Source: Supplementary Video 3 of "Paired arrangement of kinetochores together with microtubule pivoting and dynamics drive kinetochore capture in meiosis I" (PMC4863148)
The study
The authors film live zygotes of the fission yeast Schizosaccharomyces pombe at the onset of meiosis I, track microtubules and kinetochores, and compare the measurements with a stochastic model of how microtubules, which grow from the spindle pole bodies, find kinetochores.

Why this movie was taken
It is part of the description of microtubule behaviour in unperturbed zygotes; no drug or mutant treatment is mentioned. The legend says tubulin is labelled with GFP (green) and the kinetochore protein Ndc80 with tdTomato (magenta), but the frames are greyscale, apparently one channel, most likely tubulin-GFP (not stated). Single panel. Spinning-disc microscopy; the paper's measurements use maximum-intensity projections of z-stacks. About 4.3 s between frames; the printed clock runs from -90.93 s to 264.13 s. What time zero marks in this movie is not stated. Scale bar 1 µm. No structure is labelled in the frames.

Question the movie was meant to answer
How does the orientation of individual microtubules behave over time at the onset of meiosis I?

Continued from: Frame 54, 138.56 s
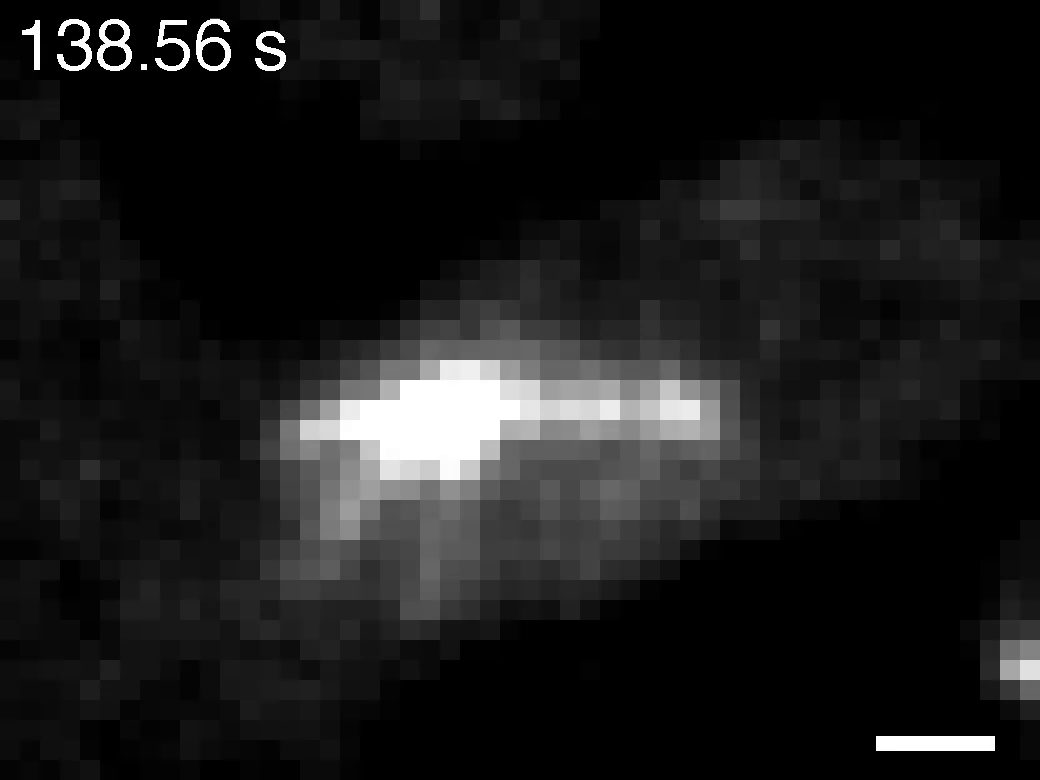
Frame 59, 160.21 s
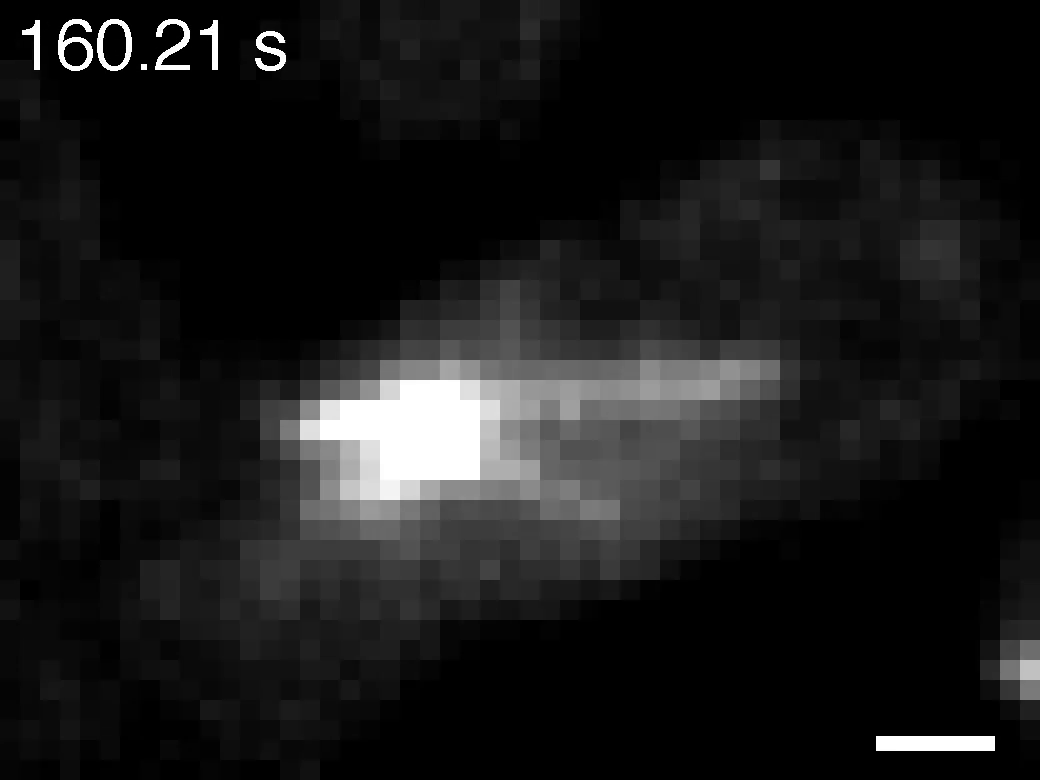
The hub is exchanging one search direction for another: microtubules pointing steeply across the nucleus are lost, and one appears in the sector between them and the level arm. The near-vertical strand is a distinct filament at 142.89 s but only a stub with haze by 147.22 s, as catastrophe would produce, although tilting out of plane could exaggerate the loss. By 155.88 s a filament appears on the other side, about 1.7 µm from the hub by 160.21 s. It arises faster than the earlier plus-end growth, so a microtubule may have pivoted or come into view. It then turns roughly 10° or more toward the level arm, which suggests pivoting, though over one frame pair.

The level arm dims near the hub, lengthens by about 0.4 µm and swings slightly away from the interior. Its tip now lies about 0.3 µm past the edge of the tubulin haze, weakening my intranuclear reading; it may be cytoplasmic, or pressing on the envelope. The filament beneath the tapered arm shrinks to a short stub, which then brightens, probably through regrowth.

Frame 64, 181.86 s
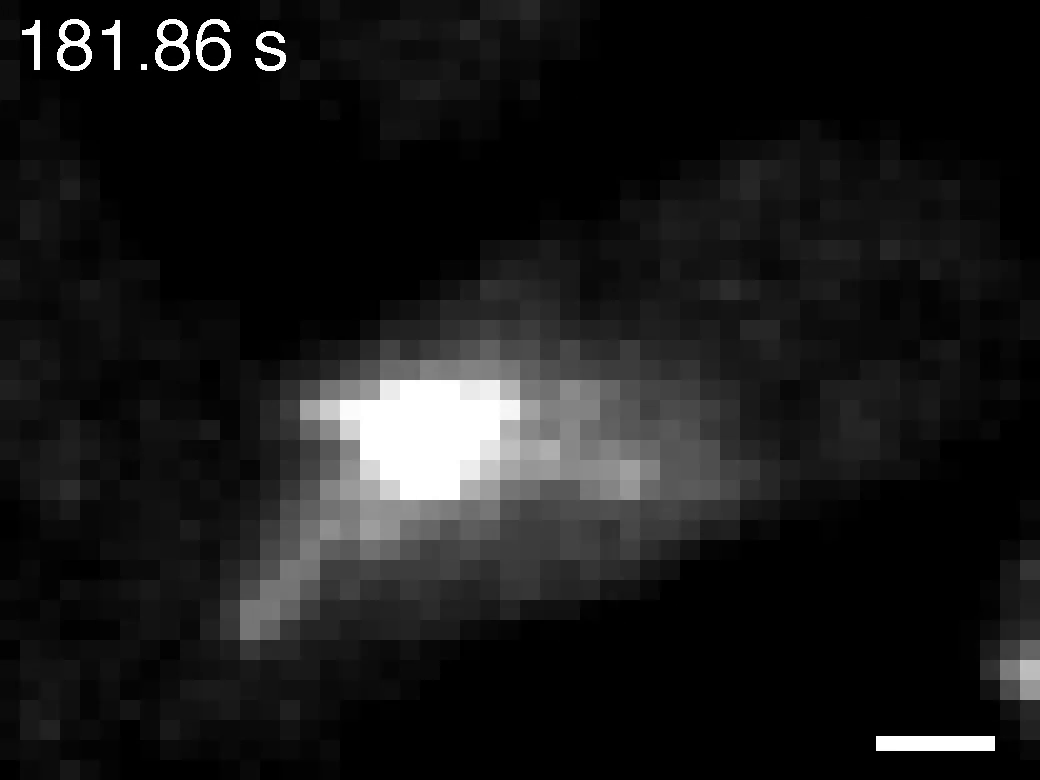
The hub redistributes its polymer: one microtubule grows out, another pivots and the level arm is lost. The stub beneath the tapered arm becomes a thin filament by 164.54 s and reaches about 2.3 µm from the hub, roughly 1.1 µm longer overall. Its average rate, near 3 µm per minute, matches the earlier plus-end growth. It steepens by about 10° while lengthening, so growth and pivoting probably occur together. Its tip runs past the nuclear haze, so it may be cytoplasmic.

The filament seen at 160.21 s keeps turning away from the nuclear interior, by 12-15° until 173.20 s, then roughly holds its angle. This multi-frame swing strengthens the pivoting reading, although its distal part dims late on.

The level arm retracts progressively and is only haze by 177.53 s, as depolymerisation would produce. The tapered arm's bright core shortens early, through polymer loss or microtubules splaying into the new filament. The hub's core broadens late, perhaps through new short microtubules.

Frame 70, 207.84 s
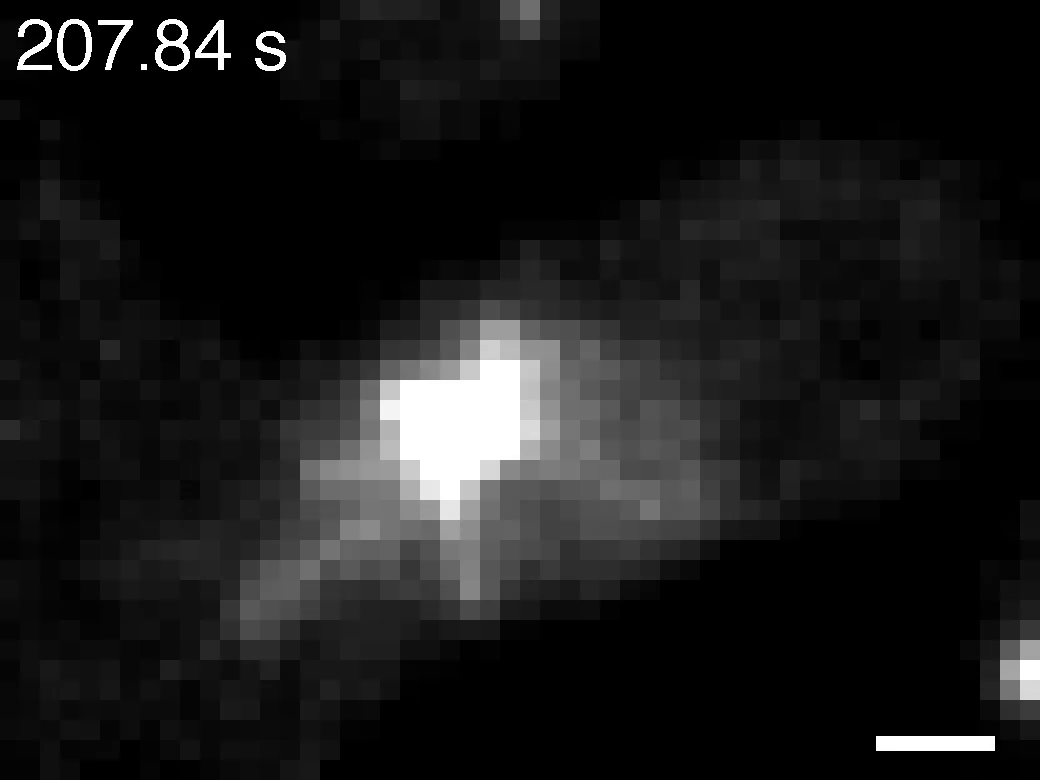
The hub again trades one search direction for another, this time mainly by turnover. The filament that had been pivoting now holds its angle, brightens and reaches the far edge of the tubulin haze by 190.52 s. It then shortens to a thick stub by 199.18 s and leaves mainly haze by 203.51 s. Shrinkage of roughly 6-8 µm per minute, faster than the growth seen earlier, fits catastrophe, perhaps of several microtubules. At 203.51 s a thin filament crosses the nucleus in the sector once held by the near-vertical strand, extending about 1 µm beyond the core. It appears too abruptly for the earlier growth rate, so it probably pivoted or emerged from the haze.

The long filament beneath the tapered arm brightens, then dims from 194.85 s. Its angle changes by no more than about 5-10° and its tip hardly moves, so it gives no clear pivoting. The tapered arm's last projection is lost, while a short projection swings toward the hub's outer side, perhaps a cytoplasmic microtubule. The bright core's centre moves about 0.3 µm away from the tapered side, through this uneven loss or through movement of the pole body.

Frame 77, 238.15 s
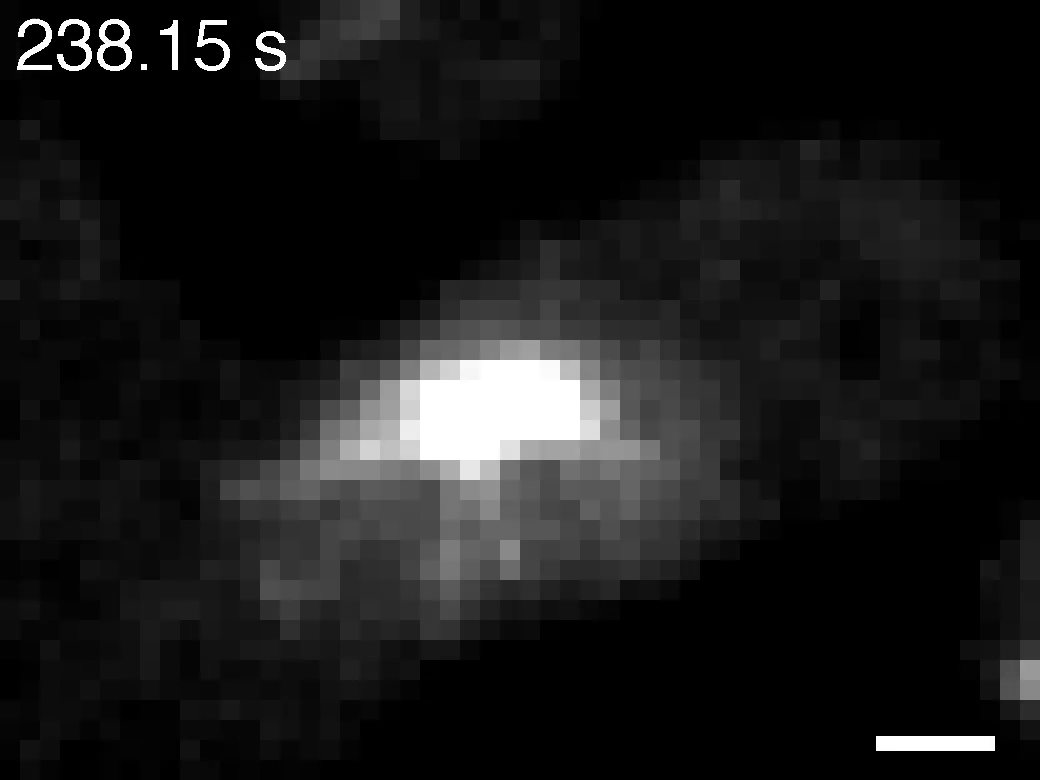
The polymer at the hub is reorganising from a compact focus into a short bar, as projections around it turn over. The saturated core is nearly as long as it is broad at 207.84 s, but by 238.15 s it is roughly 1.5 by 0.8 µm. Aligned short microtubules could produce this; so could the first separation of the pole bodies into a short spindle, but saturation hides any poles.

The filament crossing the nucleus brightens, lengthens slightly, and its slope turns 20-25° in small steps between 207.84 and 220.83 s. That gradual swing suggests pivoting, but its base and the bright core move about 0.2 µm the opposite way from its tip, so part of the turn may be movement of the hub itself. It then loses polymer, leaving two dim strands by 238.15 s, probably splayed or separate microtubules. A filament on the level-arm side reaches the haze edge, steepens distally and shortens to a stub by 229.49 s.

The long opposite filament fades as a strand about 25° shallower strengthens. Because a remnant persists near its old tip, replacement fits better than a rigid swing. The outer projection disappears by 220.83 s.

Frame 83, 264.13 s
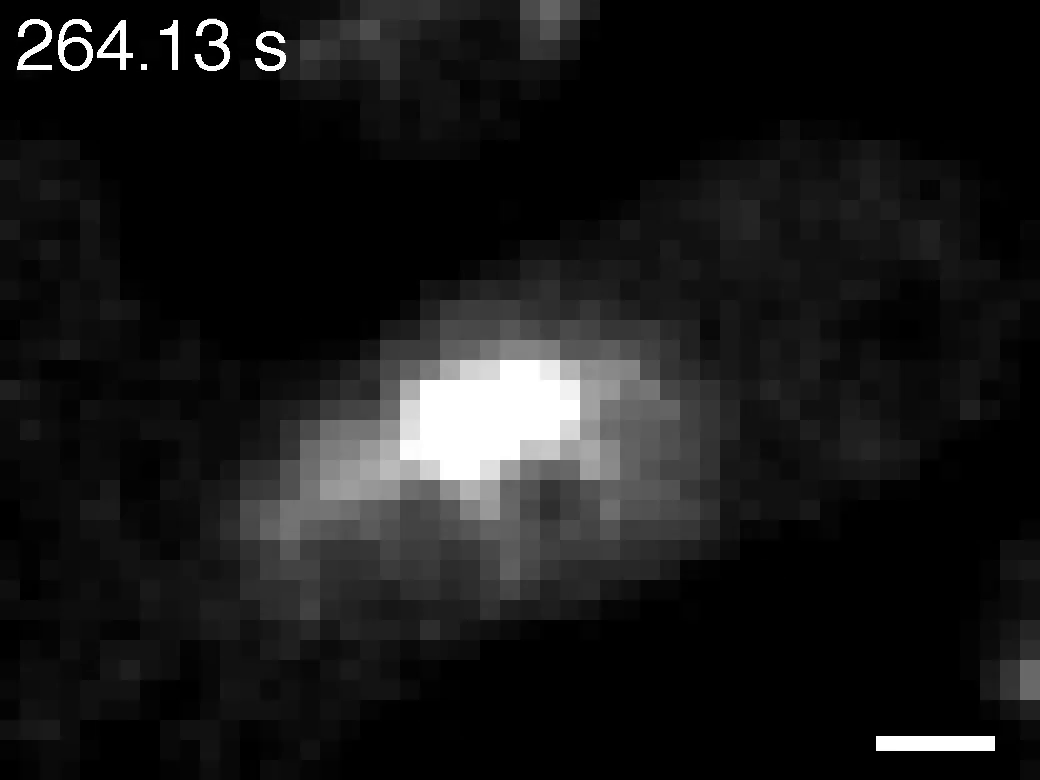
The hub keeps sampling the same sector by losing and replacing microtubules. Of the two strands crossing the nucleus, one loses its distal part by 242.48 s, while the other survives until 246.81 s. Both are reduced to a stub by 251.14 s, as separate catastrophes would produce. The stub stays bright, and by 264.13 s a thin filament again reaches about 1 µm from it, probably through rescue or new growth, although its late, abrupt appearance could include pivoting into view.

On the level-arm side, a steep filament replaces the nearly level projection, persists along the haze margin until 255.47 s, then fades to a short remnant. The opposite strand brightens into a tapered bundle at 246.81 s, loses polymer, and ends broader, shorter and roughly 10° steeper, so pivoting and turnover cannot be separated there.

The saturated bar tilts slightly but does not lengthen lastingly, so early pole separation gains no support. Across the movie, orientation probably changes through both pivoting and turnover; kinetochore capture remains untested.

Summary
In a fission yeast zygote entering meiosis I, the spindle pole body anchors microtubules at one end while their free plus ends grow and shrink, so the array keeps changing the directions in which it probes the nucleus. At -90.93 s most polymer lies in one straight bundle about 2.6 µm long. By -47.63 s several arms converge on one hub, probably a pole body, and by 0 s two bundles form a V. An outer extension, probably cytoplasmic, reaches nearly 3 µm, then shrinks to a residue by 17.32 s. From 47.63 to 64.95 s a new arm grows at about 3-4 µm per minute, as plus-end growth would produce. After 73.61 s the long bundles lose polymer, and by 181.86 s thin, short-lived filaments surround a compact bright hub. Their loss and replacement continue to 264.13 s, when the hub is a short bar. No spindle lengthening is visible, and kinetochores cannot be identified.

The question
The movie answers this partly. Microtubule orientation is not fixed: arms hold an angle for tens of seconds, then swing roughly 10-25° within about 10-20 s, without a consistent direction. The best evidence for pivoting is -60.62 to -47.63 s (an arm dips and partly returns), 4.33 to 17.32 s (about 25° while the neighbouring bundle keeps its angle) and 155.88 to 173.20 s. Two other swings are weaker: from 116.91 to 138.56 s all arms turn in the same sense, by different amounts, so rotation of the array may contribute, and from 203.51 to 220.83 s the hub itself shifts. Orientation also changes by turnover, clearest at 177.53-207.84 s. Earlier fission yeast work found ATP-independent pivoting of about 0.001 rad² per second for a 1.5 µm microtubule (PMC4127178), or about 8° in 10 s, the same order as most swings here. Single microtubules are not reliably resolved and the view is probably a projection, so the movie cannot give true three-dimensional angles or show whether pivoting is thermal or helps capture.

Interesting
First, polymer shifts from long bundles to a compact hub that becomes a bar about 1.5 by 0.8 µm by 238.15 s. This could be short microtubules left where captured kinetochores gather: in a companion movie from this study, kinetochores collect at a similar hub as its tubulin brightens. It could also be pole bodies beginning to separate. I am confident of the compaction but not its cause; the kinetochore channel and a pole body marker such as Sid4, imaged without saturation, would tell.

Second, bundles lose microtubules unevenly. Between 73.61 and 99.59 s the bright core retreats while a thin survivor stays within about 10-15° of the old direction, so bundling might preserve a search direction through individual catastrophes. I am moderately sure. Tubulin intensity calibrated to microtubule number, with and without the crosslinker Ase1, would test it.

Third, the long outer extension is lost by 17.32 s while intranuclear arms persist. The cytoplasmic horsetail array is known to dissolve at the onset of meiosis I (PMC3382715), and the companion zygote loses a similar strand, so this may be its last remnant. Confidence is moderate, because later filaments here also pass beyond the nuclear haze. A nuclear envelope marker, with many zygotes aligned in time, would test it.

